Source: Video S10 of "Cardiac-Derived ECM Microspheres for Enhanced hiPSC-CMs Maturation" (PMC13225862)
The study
The authors make porous microspheres, roughly 0.2 mm across, from decellularized pig heart extracellular matrix (dcECM), crosslinked with glutaraldehyde. They seed them with cardiomyocytes derived from human induced pluripotent stem cells (hiPSC-CMs) and follow the cultures for up to 8 months.

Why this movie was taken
It is one of a series of brightfield recordings (days 30 to 240) used to follow the contractile activity of the cells over time; this one is day 210. One panel, no stain and no fluorescence: the cell line carries the calcium sensor GCaMP, but it is not imaged here. No added drug or electrical pacing is mentioned. The round bodies in the frames are presumably the microspheres; the paper does not label the other structures. The methods give 100 frames per second on a temperature-controlled stage, but the playback speed of this file is not stated, and many of its frames are repeats. No clock or scale bar is visible.

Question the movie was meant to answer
Is there any movement in the culture at this age, and if so where, how often, how regular, and is it coordinated across the field?

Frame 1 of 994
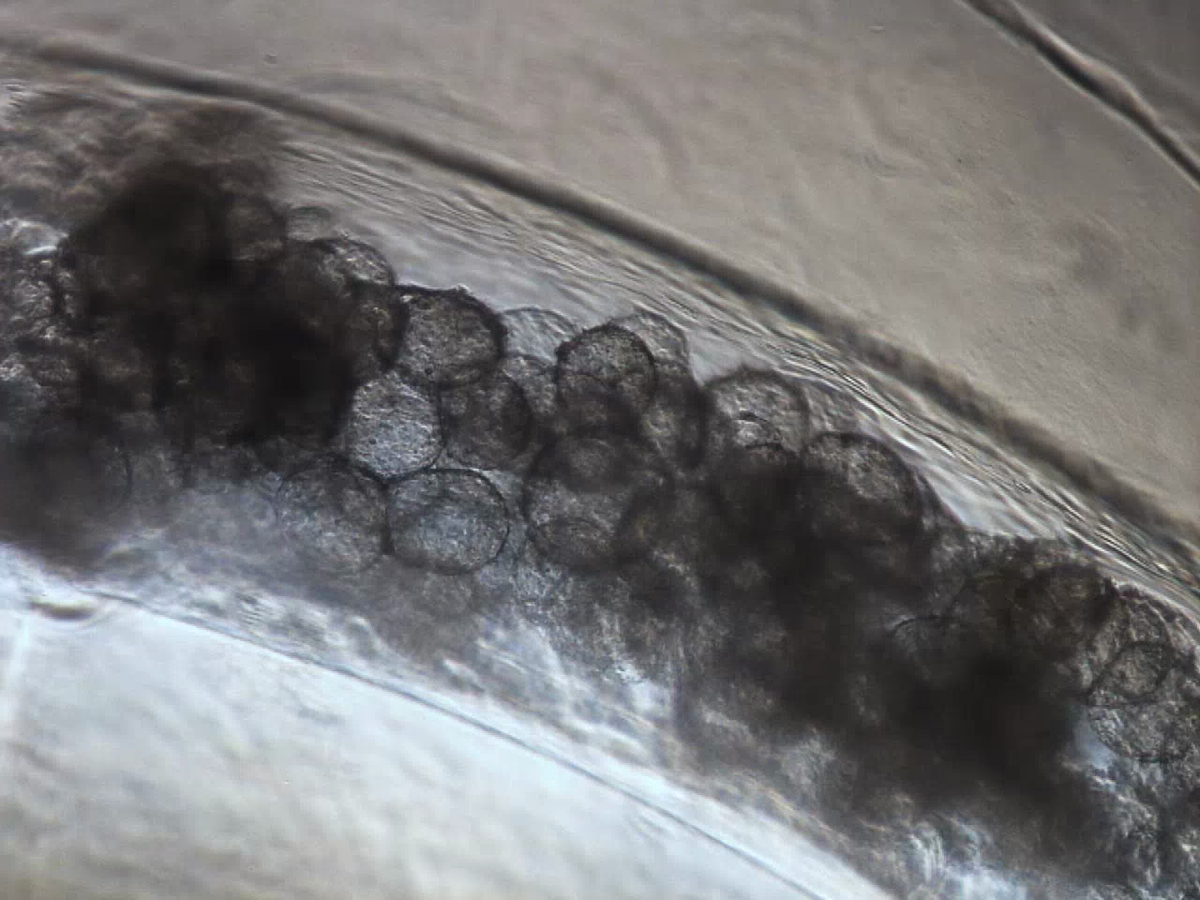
The culture has become a continuous, curved strip of tissue, in which dozens of microspheres, presumably the dcECM carriers, are packed against each other and bridged by material that should include the hiPSC-cardiomyocytes. Individual cells cannot be resolved. Brightfield contrast comes from thickness and density, so the near-black masses are probably stacked spheres and compact tissue, and darkness alone does not show that cells are dead or alive. Along the convex side, fine parallel streaks follow the strip's edge; they may be aligned cells or matrix under tension, perhaps laid down by non-muscle cells. Similar arcs border this study's cultures at days 150, 180 and 240, so some of the outline may instead belong to the culture vessel.

In cardiomyocytes generally, a spontaneous action potential opens L-type calcium channels, calcium released from the sarcoplasmic reticulum activates the sarcomeres, and gap junctions pass excitation to neighbours. Cells that adhere to the spheres would pull on them, making the spheres passive markers of force. After 210 days, the test is whether pacemaking, coupling and contractile machinery all survive, and whether separate clusters act as one tissue or as independent beaters, without any mentioned drug or pacing.

For now the strip is structurally intact, with rounded spheres still held together. A single frame cannot tell whether it is relaxed, contracting or quiescent.

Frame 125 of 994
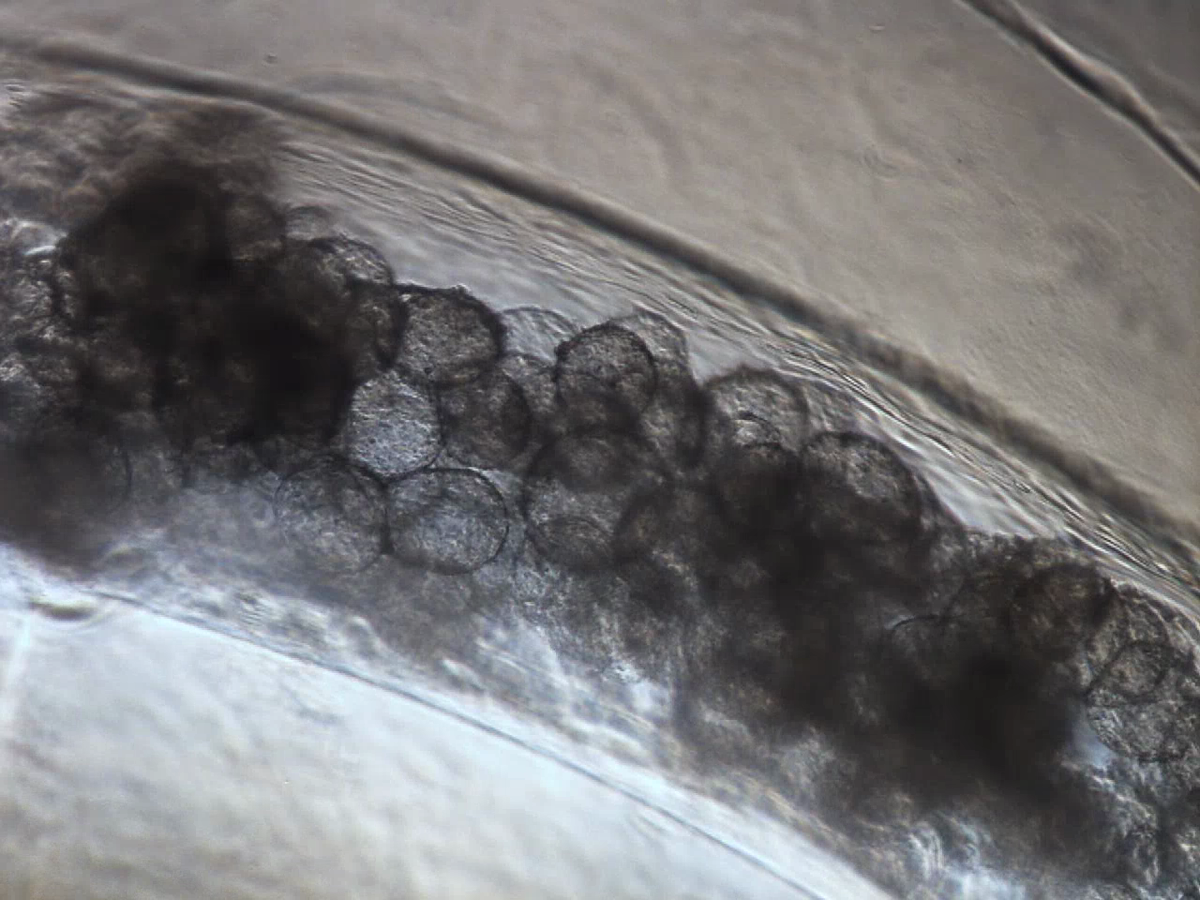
The tissue shows no resolvable contraction over this interval. Neighbouring microspheres keep the same contacts, outlines and spacing, and the streaked convex margin neither shortens nor bends, so any differences are no larger than frame-to-frame flicker. If cardiomyocytes were shortening strongly against these spheres, the spheres should be drawn together and then recoil, and neither phase appears at the moments sampled.

This fits a pause between spontaneous beats, but also contractions too weak to deform a thick, crosslinked matrix, or cardiomyocytes that have lost excitability or contractile function. Brightfield cannot separate these, because calcium transients without visible shortening would go unseen. A brief twitch could also fall between the sampled moments, and with repeated frames and unknown playback speed the length of this quiet period cannot be stated. Stillness here is therefore not evidence of cell death, and rate, regularity and coupling remain untested.

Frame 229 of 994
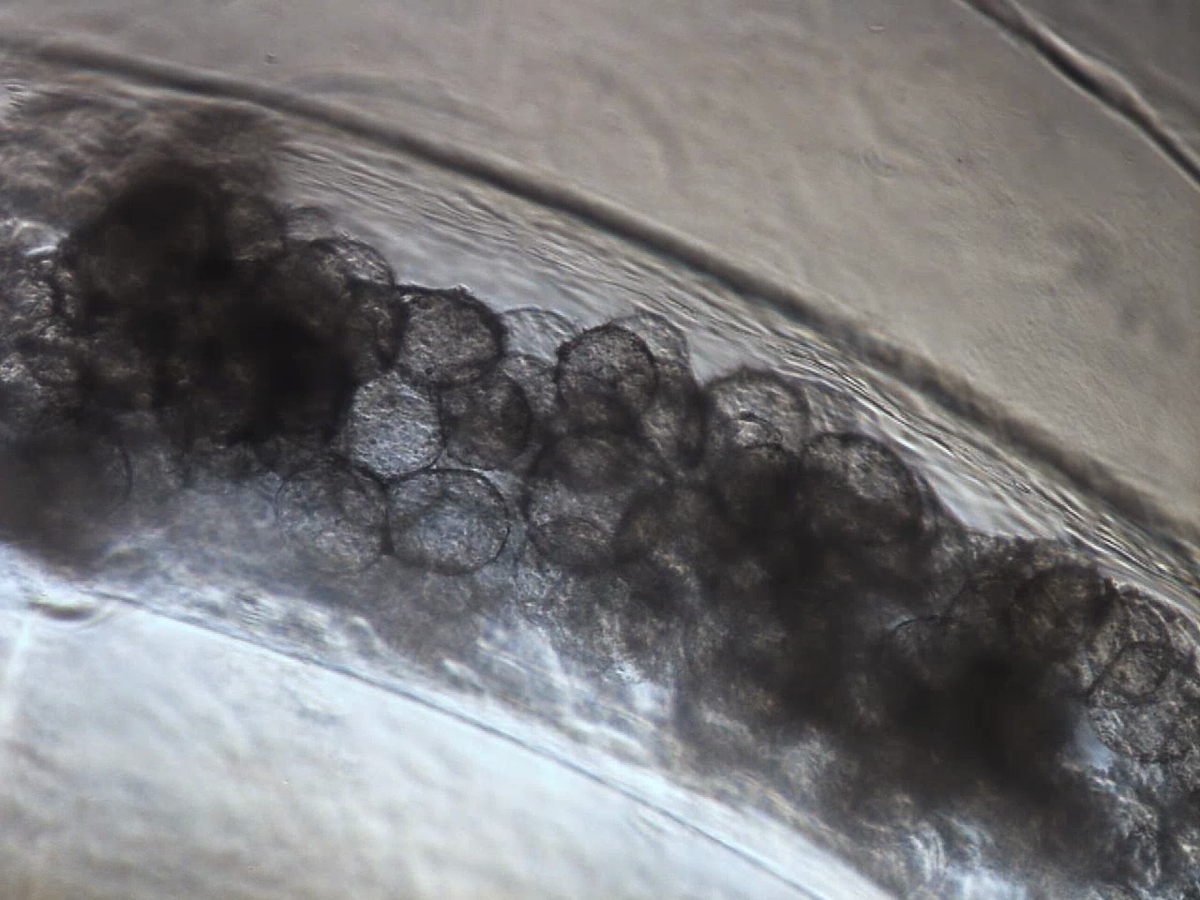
The tissue again shows no resolvable contraction. The microspheres in the more transparent middle of the strip, where a pull would be easiest to see, keep their outlines and mutual contacts, and the streaked convex margin stays the same length and curvature. No sphere pair closes and reopens. At about frame 223 the spheres shift together toward the strip's right end by less than a hundredth of a diameter while the streaks stay still; this could be a faint movement of the tissue or image compression, and is too small to call a beat.

A second quiet stretch makes frequent, strong, strip-wide beating less likely. Infrequent pacemaking, local beating hidden inside the dense masses, or force too small to deform the crosslinked spheres and surrounding matrix all remain possible, as does loss of contractile function. The steady shape shows mechanical stability, which matrix alone could provide, so it says nothing about whether the cardiomyocytes are viable or coupled.

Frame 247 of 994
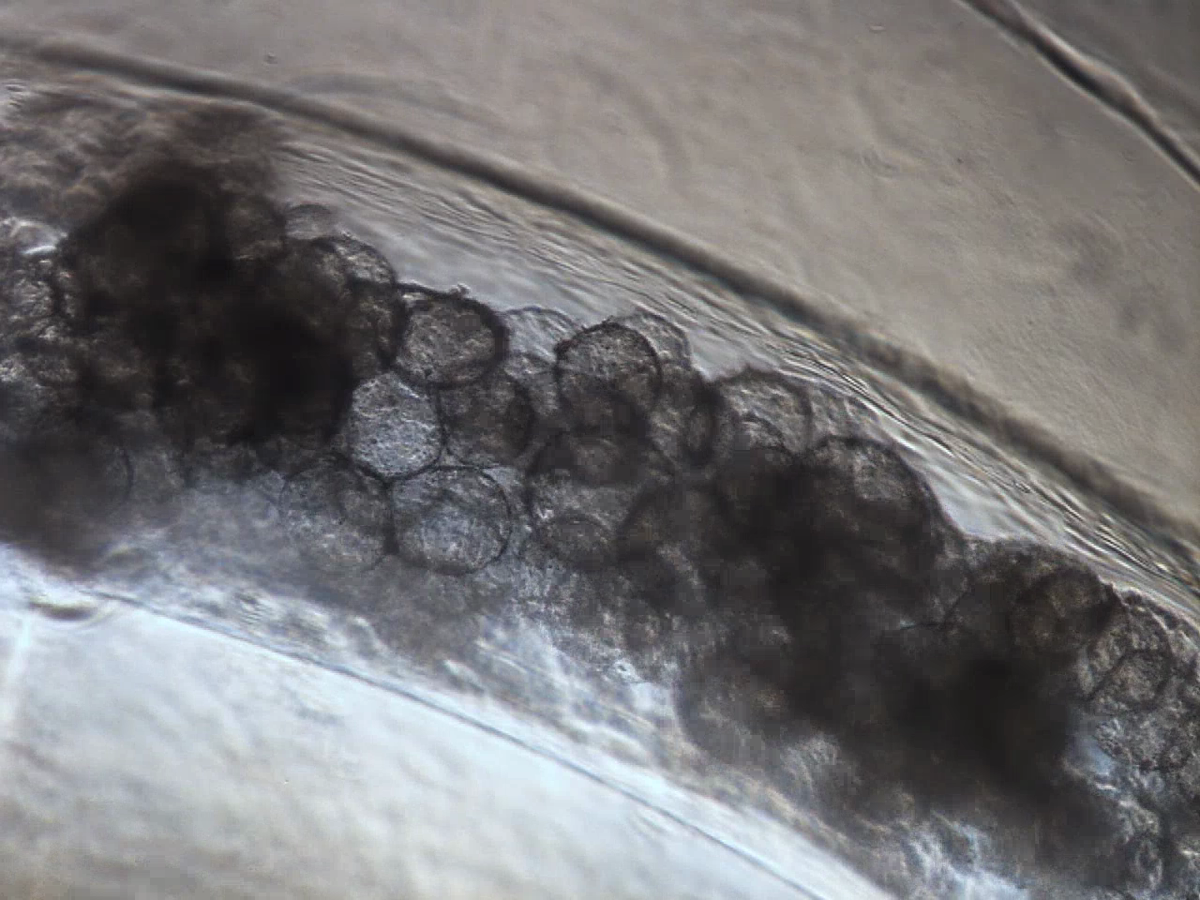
The tissue contracts for the first time, and the movement begins at the strip's right end. By frame 235 microspheres there have moved toward the concave side by two or three hundredths of a sphere diameter, while spheres farther left barely respond. By frame 247 the right-end spheres have gone about seven hundredths of a diameter, now also along the strip, and those on the left flank of the right-hand dense mass have been drawn about half a tenth of a diameter toward that end. The middle spheres swing partly toward the convex side, and those beside the far-left mass move only about a hundredth. The far-left mass and streaked margin stay still, so stage drift is excluded.

The sudden onset and movement of many spheres together fit a spontaneous action potential triggering calcium release and sarcomere shortening. Because the right end leads, the first cells to shorten probably lie near or beyond that end. This makes complete loss of contractile function unlikely; the earlier stillness fits a pause between beats. The leftward spread could be excitation travelling or load passing through shared matrix, so electrical coupling is unproven. Recoil has not yet appeared, and one event gives no rate or regularity.

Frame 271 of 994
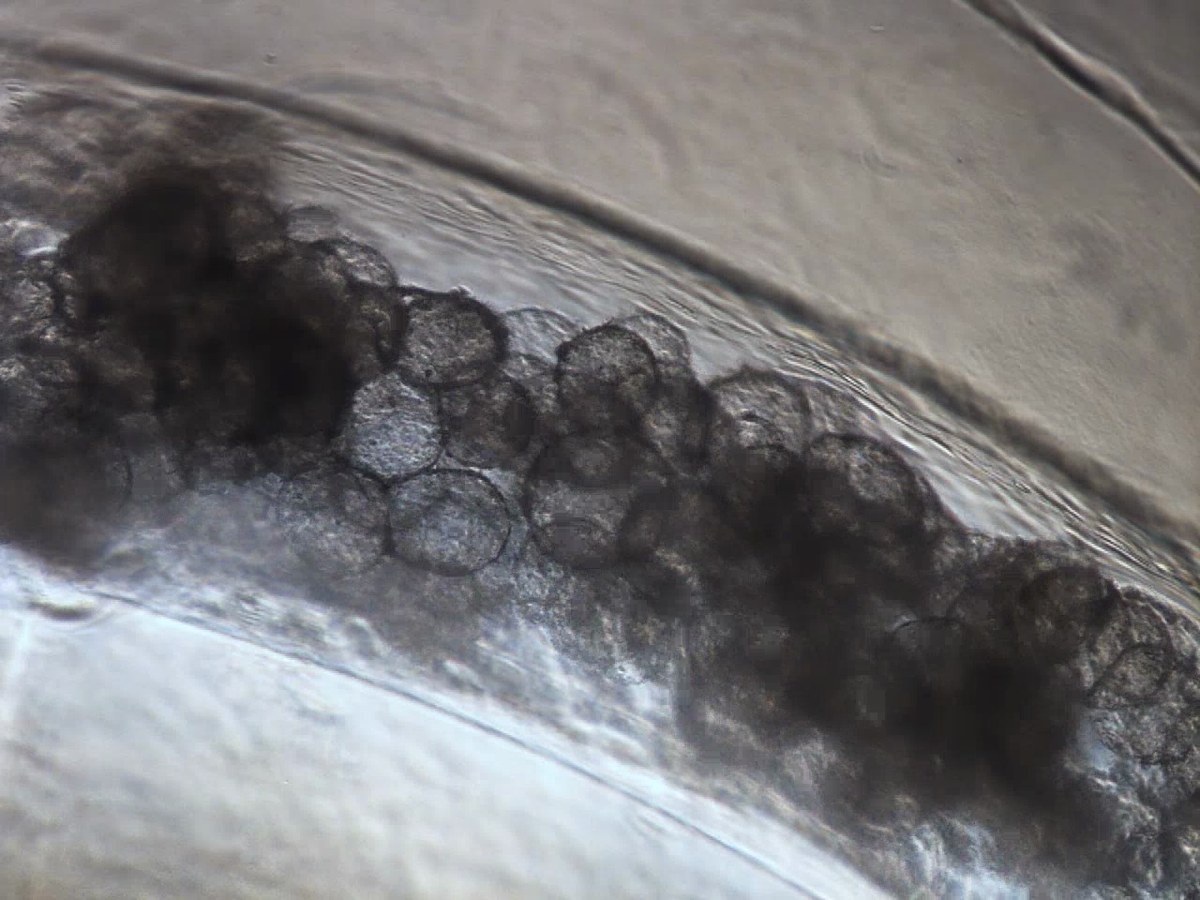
The tissue finishes contracting and then relaxes most of the way. At frame 259 the pull is greatest: spheres from the left flank of the right-hand dense mass to the right end are displaced by about eight hundredths of a diameter toward the strip's right end, spheres beside the far-left mass by about half as much, and the far-left mass itself now moves too, by about two hundredths. At frame 271 the middle and right-hand spheres abruptly return about two-thirds of the way, while the streaked margin stays still throughout.

This recoil supports a reversible twitch rather than slipping or tearing of the matrix. In cardiomyocytes generally, relaxation follows as SERCA returns calcium to the sarcoplasmic reticulum and the sodium-calcium exchanger exports it, so cross-bridges detach; here the stretched matrix probably helps pull the spheres back. The far-left mass moves last and least, as expected if it is dragged through compliant matrix, although late excitation of weak cells there would look similar. Movement spans most of the strip, but one contraction-relaxation cycle tells us nothing about rhythm or strip-wide electrical coupling.

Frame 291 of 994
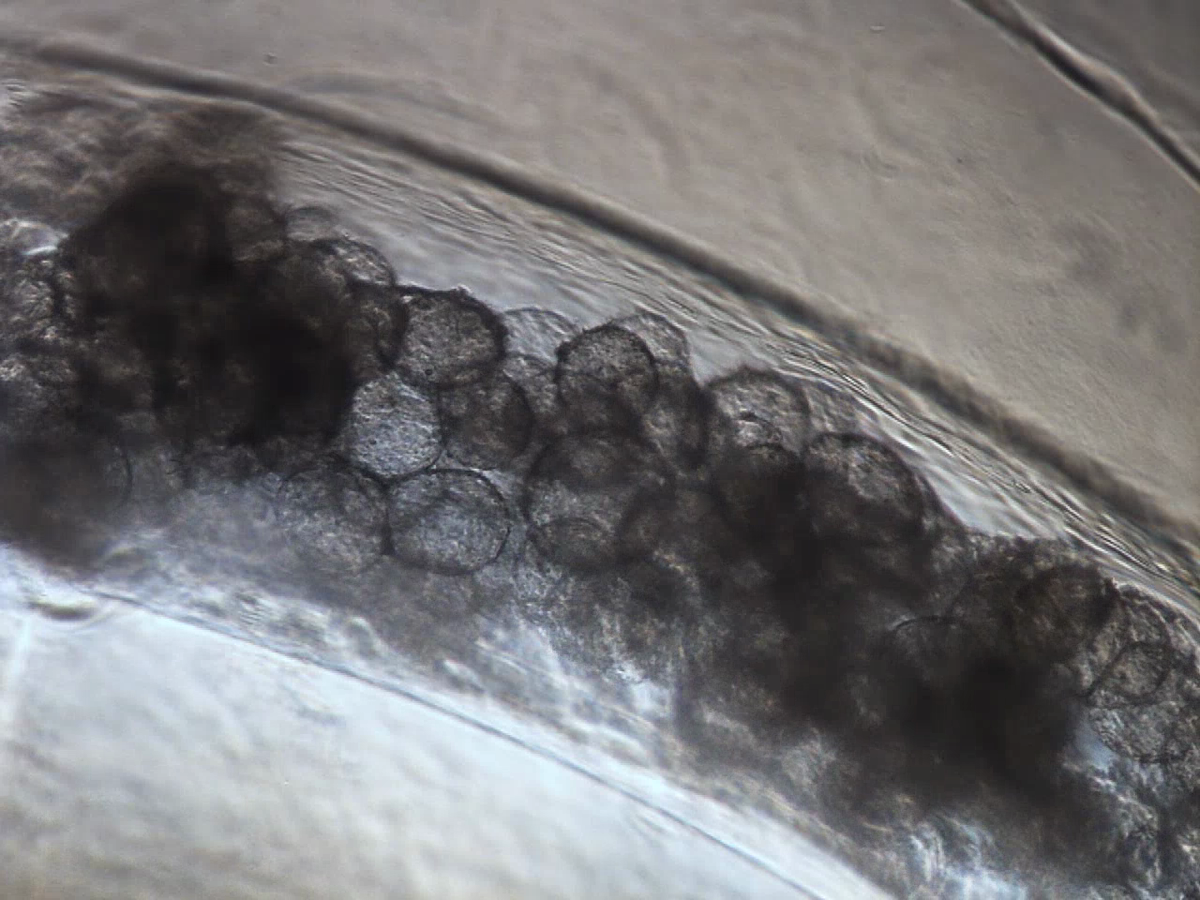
The tissue keeps relaxing after its twitch, with no second contraction. Around frame 283 spheres in the middle and around the right-hand dense mass return by another hundredth or so of a diameter, and they then hold through frame 291, still about a hundredth of a diameter short of the position they held in the first quiet stretch. Spheres beside the far-left mass and the mass itself change less, and the convex margin is still.

This fits cardiomyocytes late in relaxation: calcium is probably nearly cleared, few cross-bridges remain attached, and the crosslinked spheres and matrix are drawing the strip back to its resting shape. The small remainder could be residual active tension or viscoelastic lag in the matrix; neither calcium nor force is visible to tell which. Because the picture refreshes only about every 12 frames, the apparent hold may also be a repeated image. The next beat would have to wait for a pacemaking cell to depolarize to threshold, or for excitation to arrive from elsewhere. The absence of an immediate repeat argues against sustained, rapid twitching, but the interval is too short to give a beat rate.

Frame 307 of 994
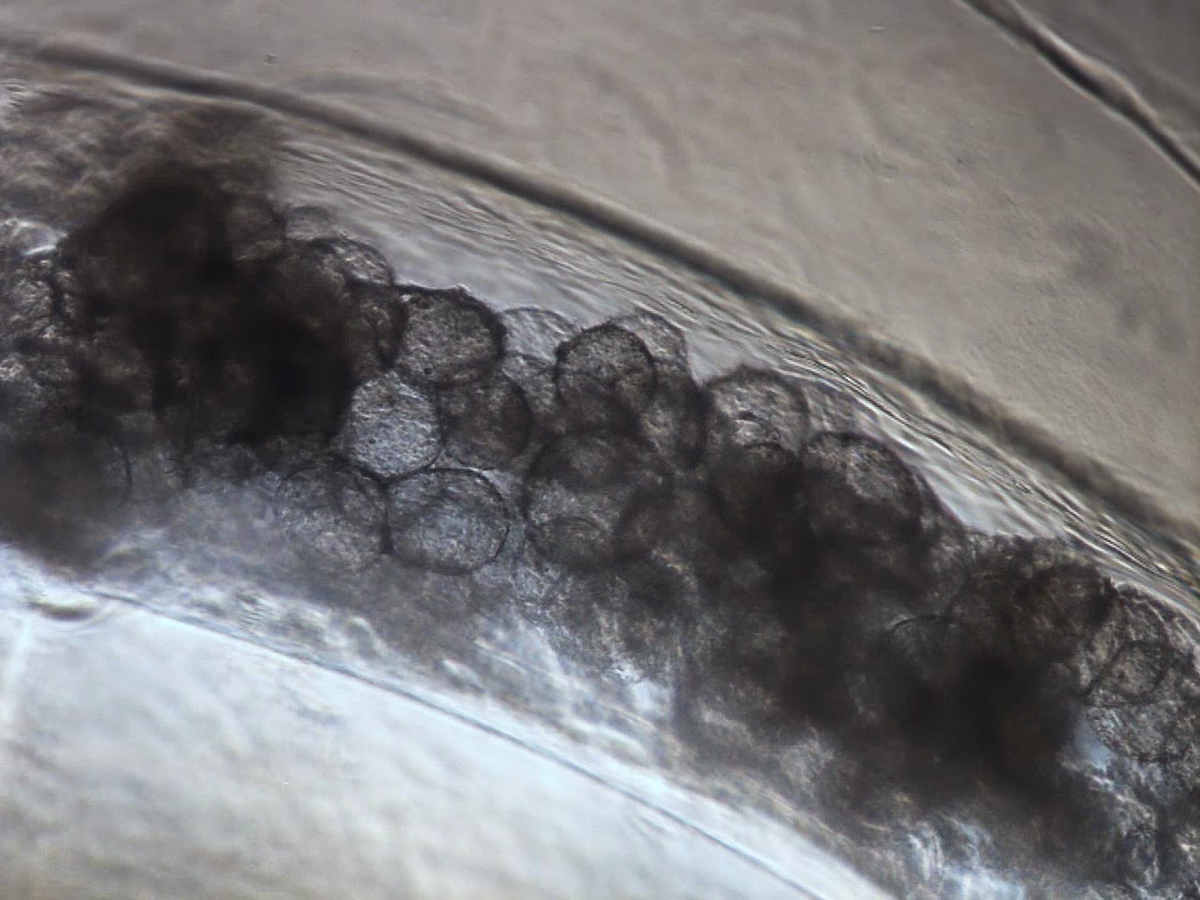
The tissue completes its recoil. At frame 307 the whole sphere-bearing strip, including the spheres beside the far-left mass and to a smaller extent the mass itself, slips back away from the right end by about a hundredth of a diameter. The step is largest from the transparent middle to the right end, and the streaked convex margin stays fixed, so stage drift is not the cause.

The movement continues in the direction of the earlier recoil, is small, and brings the spheres to within a few thousandths of a diameter of where they lay in the first quiet stretch, so it is best read as the end of the first relaxation rather than a second contraction. Cross-bridges have probably finished detaching and the stretched matrix has taken up its slack. From first movement to full recovery the cycle has taken about 70 frames, although the picture appears unchanged between about frames 287 and 305, so the real finish may be earlier. A single cycle still gives no interval, and coupling between clusters cannot be claimed.

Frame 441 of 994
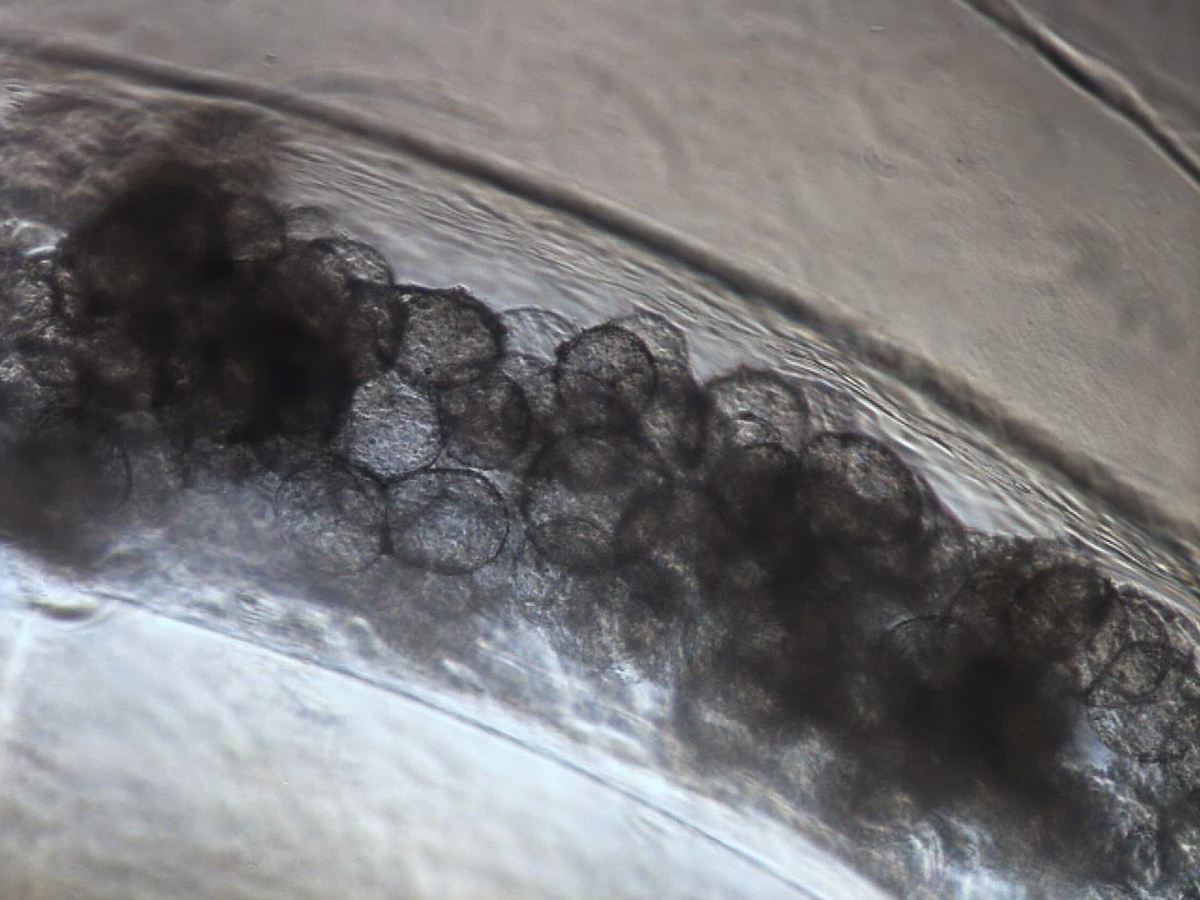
The tissue is quiet, with all spheres back at their resting positions. Between the transparent middle and the right-hand dense mass, contacts and outlines hold through frame 441, with no return toward the right end. The left-hand spheres and both margins are also still, with only flicker-level texture changes.

The lack of any movement after frame 307 confirms that the last small step there was the end of the first twitch and not a second beat. The strip has settled where it lay before contracting, so the matrix stored the work elastically and did not creep to a new length or slip.

The cardiomyocytes are probably in diastole, with calcium low and cross-bridges detached. A contraction like the first would displace spheres for dozens of frames and could not be missed here; one too weak to move the spheres, or shorter than the roughly 12 frames between image refreshes, could be. Spontaneous activity therefore looks sparse, with one contraction so far, and rhythm and coupling between clusters remain untested.

